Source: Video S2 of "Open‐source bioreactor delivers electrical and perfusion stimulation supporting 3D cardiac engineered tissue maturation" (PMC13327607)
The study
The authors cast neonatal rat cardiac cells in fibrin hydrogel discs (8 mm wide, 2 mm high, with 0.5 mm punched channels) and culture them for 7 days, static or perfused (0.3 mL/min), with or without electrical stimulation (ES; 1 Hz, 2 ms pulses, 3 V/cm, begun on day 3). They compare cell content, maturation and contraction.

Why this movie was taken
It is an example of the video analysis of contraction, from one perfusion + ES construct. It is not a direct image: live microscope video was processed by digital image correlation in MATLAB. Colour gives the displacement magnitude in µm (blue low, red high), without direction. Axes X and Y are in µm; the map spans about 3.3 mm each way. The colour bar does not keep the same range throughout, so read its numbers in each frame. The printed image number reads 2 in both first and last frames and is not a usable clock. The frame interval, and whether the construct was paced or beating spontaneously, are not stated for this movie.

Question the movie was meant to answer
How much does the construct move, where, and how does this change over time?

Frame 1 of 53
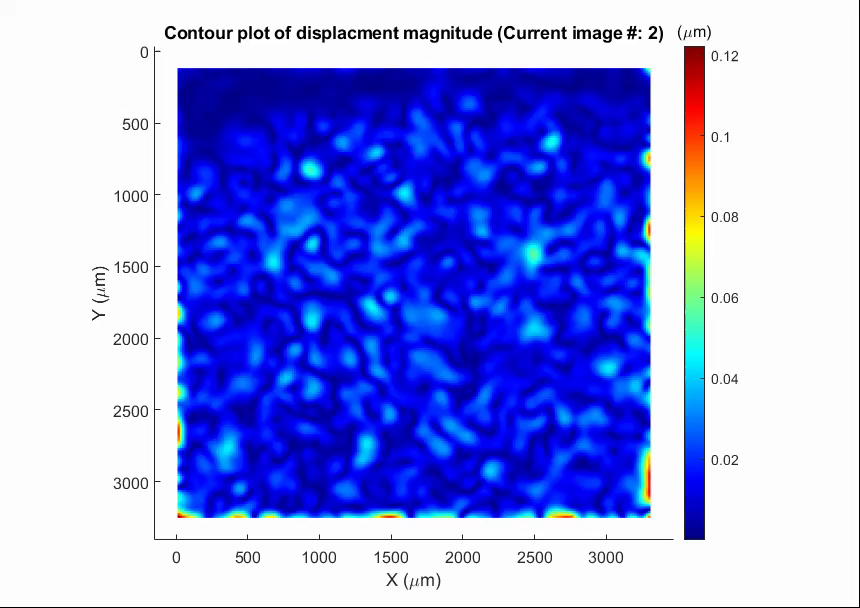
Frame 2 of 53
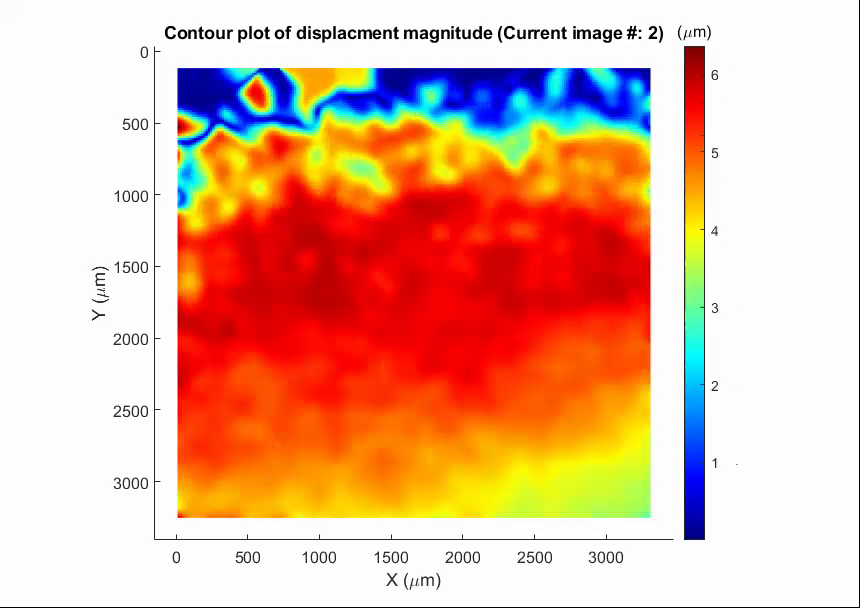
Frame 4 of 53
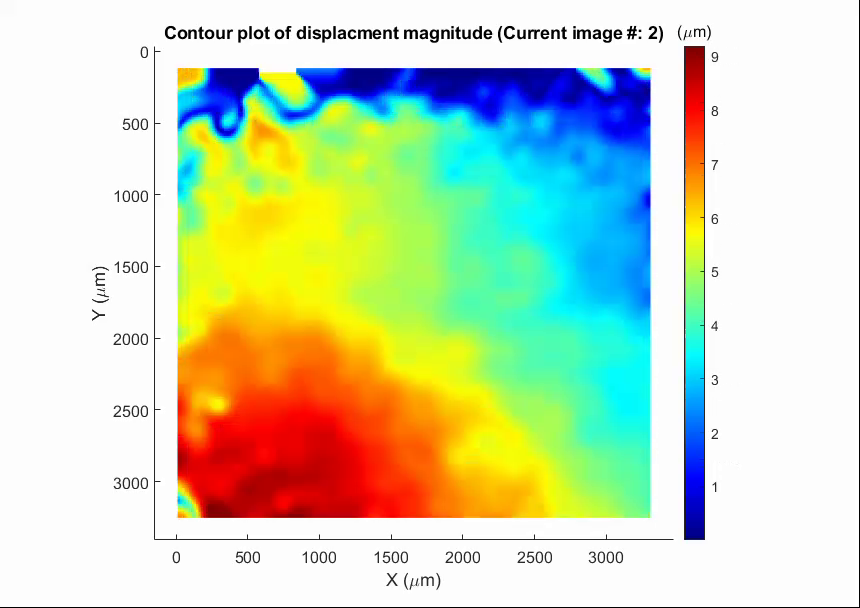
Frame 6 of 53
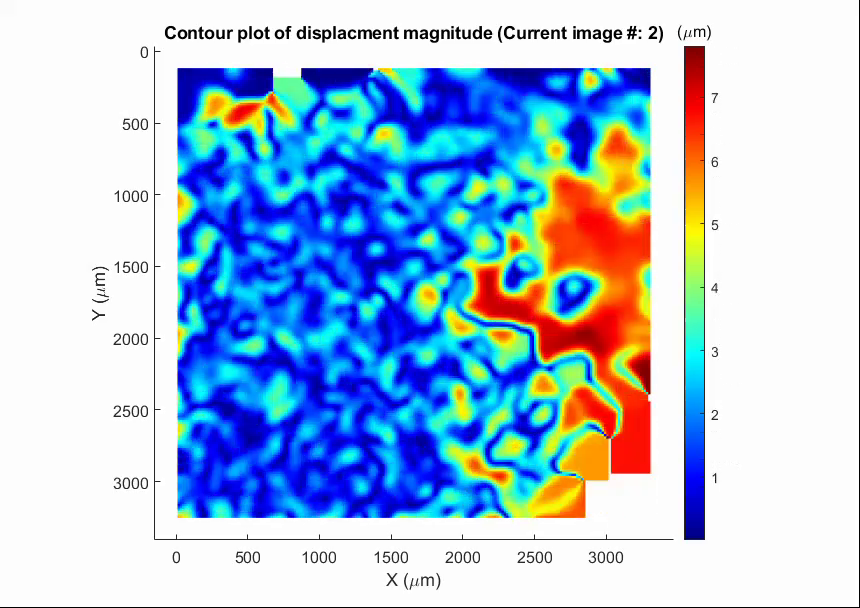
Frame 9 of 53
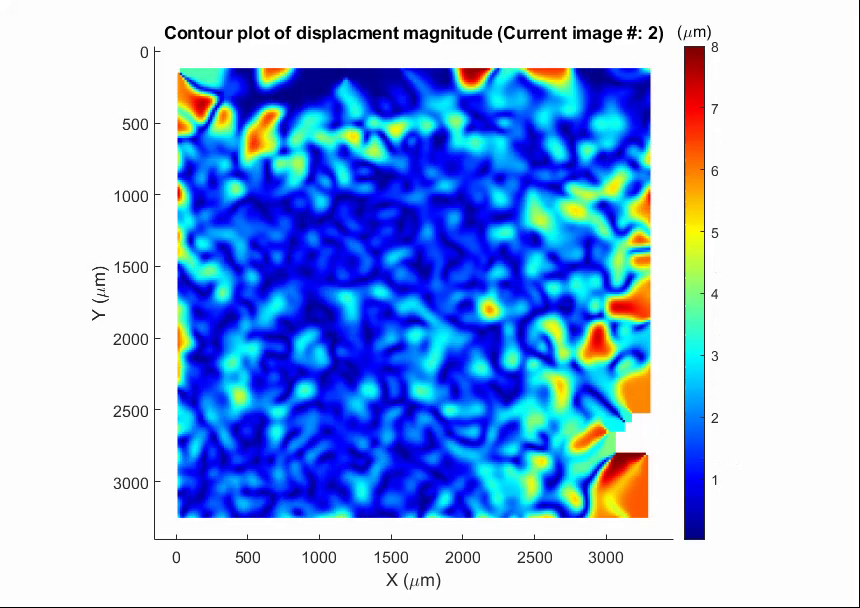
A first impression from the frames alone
Tissue leaves peak shortening without a visible pass through its mid-upstroke reference. Seen: in frame 3 most tissue is 4-6 µm from reference and about 3 µm at one far corner. One frame later it spans roughly 2.5 to 9 µm, with no near-zero zone inside the moving tissue, and the main gradient has turned from across the band to diagonal. The same change recurs in frames 32-33. Inference: if the reference lies on the upstroke and relaxation retraces that path, each point must cross near zero. Then the leading corner moved from about 4.5 µm on one side to 8-9 µm on the other, some 13 µm in one frame. Otherwise the tissue relaxes along a different path, a loop around the reference, as unequal relaxation of coupled cells or viscoelastic fibrin could produce. The first option means very fast recoil and the second means mechanical hysteresis; magnitude alone cannot separate them, and the earlier account does not settle which.

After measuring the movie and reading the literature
Beating tissue disc returns by another path
Between two frames this displacement map of a beating heart-tissue disc goes from peak shortening to 3–9 µm from its reference without being caught near it, in 2 of 2 beats; the authors' other movies suggest ordinary causes: fast relaxation, coarse sampling and a return path that differs, partly because the whole disc shifts.

A cardiac disc twitches, and each map shows how far every point lies from one reference image. The reader noticed that, as the tissue leaves peak shortening, the map changes from a band to a diagonal field with no point caught near the reference. The pixels confirm it in 2 of 2 beats: no tissue pixel is below 1 µm in frames 2-4, the gradient turns from -100° to 131°, and the second beat reproduces the maps at r = 0.98-0.997.

The reader offered very fast recoil or a loop. The decisive test, vectors for this movie, cannot be run. I used the two sister movies, apparently one other construct.

Speed: a straight passage needs 7.9-12.6 µm in one image. In the raw clip S1, 52 of 52 tissue patches make a step at least that lower size, and median relaxation steps are 12-13 µm, given an assumed scale. At about 30 ms per image a crossing is easily skipped.

Path: in S3, on the right, 359 of 420 arrows point west at onset and 367 of 430 east late in relaxation; the second beat gives 348 of 395 and 395 of 440. A retraced line cannot end on the opposite side. But S1, where motion is largest, has thin loops: 42 of 52 patches share a sense, only 18 are open by more than 1 px, and the scatter exceeds the median gap.

Cause: translation plus rotation of the whole disc explains 85-89% of the late S3 field, against 57-62% at onset and mid-relaxation. Much of the open path is therefore the disc shifting bodily, not hysteresis inside the tissue. Viscoelastic fibrin and unequal cell relaxation, the reader's mechanisms, remain untested. The small second bump after each beat in Fig. 6d may be this shift; that is inference.

So normal speed, coarse sampling and a modestly different return path suffice. For S2 itself a straight line remains possible.

A caution for users of the data: no S2 value exceeds 9.13 µm, and the maximum in Fig. 6d is flat near twice that. Both fit a four-pixel search limit at 4× and 2×, an inference from assumed image size. S1 tissue appears to move 43 µm in the median patch, so plotted displacements may be clipped.

The paper passages and figures opened do not discuss the path. Repeating contraction-relaxation loops are already reported in beating hearts (PMC5387404). What is left is one small in vitro case.

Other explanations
1. Straight retraced path, crossing the reference between samples (about 23%). For: the needed 7.9-12.6 µm steps are ordinary in S1, and S1 paths are nearly straight (gap 6.5% of length; 34 of 52 patches not beyond 1 px in the common sense). Against: S3 arrows end on the opposite side, 2 of 2 beats. S2 alone cannot exclude it.
2. Wide loop with no crossing as sole cause (about 7%). For: magnitudes allow small steps. Against: S3's wide sweep is at low amplitude and mostly bulk shift; S1's high-amplitude loops are thin.
3. Continued shortening in the same direction (about 3%). For: S2 shows no direction. Against: lower right is already falling in frame 3, and bottom-left would then have to go from +8 µm to out of range on the other side.
4. Correlation artefact (under 3% for frames 3-4). Against: smooth fields, beat-to-beat r 0.98-0.997. It does govern frames 5-29.
5. Dropped frames: not excluded, though the 29-frame beat matches the roughly 30-image beats of Fig. 6d.

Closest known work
Nearest: PMC5387404 (opened at passages): markers on in situ beating hearts follow, for every beat, a conserved contraction-relaxation trajectory, 'a kind of hysteresis loop' attributed to viscoelasticity; 25 fps or lower aliases it. Same: repeating open path and the sampling limit. Left as new: only the setting, one fibrin disc in vitro, and that the late part of the path is mostly a bulk shift.
PMC7511828 (opened at passages): in cardiomyocyte sheets contraction and relaxation motions differ in place, and directions depend on pacing site; no point loops in those passages.
PMC6895104 (opened at passages): adaptive reference for image correlation, since static references mislead in beating tissue; no path asymmetry in those passages.
PMC4312577 and PMC8886216, opened at passages: marker kinematics and scalar peaks; no loops there.

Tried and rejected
Against my reading: S1 grid, 10 of 52 patches loop in the opposite sense, 7 of 52 by more than 0.5 px; forward-backward scatter (1.45 px) exceeds the median gap (0.79 px); with correlation above 0.85, still only 25 of 33 agree and 10 of 33 exceed 1 px. The clear 2 px loops were hand-picked patches. Static background in S1 varied by 0.2-0.5 px. Late S3 arrows are largely rigid-body motion, which replaces my earlier preference for travelling activation. Arrow-head reading is imperfect: 52 of 420 onset arrows read east, and in a check signs were set by consensus, which inflates all fits.
Rejected: S1 overview panel, a still image; S1 second beat as a repeat, since states pair in mirror order and the reversed run overlays the first; authors' dots, which jump and do not all close; structure-tensor angles near peak, biased by overlapping arrows. The straight-step statistic for frames 32-33 gave no value (missing pixels).

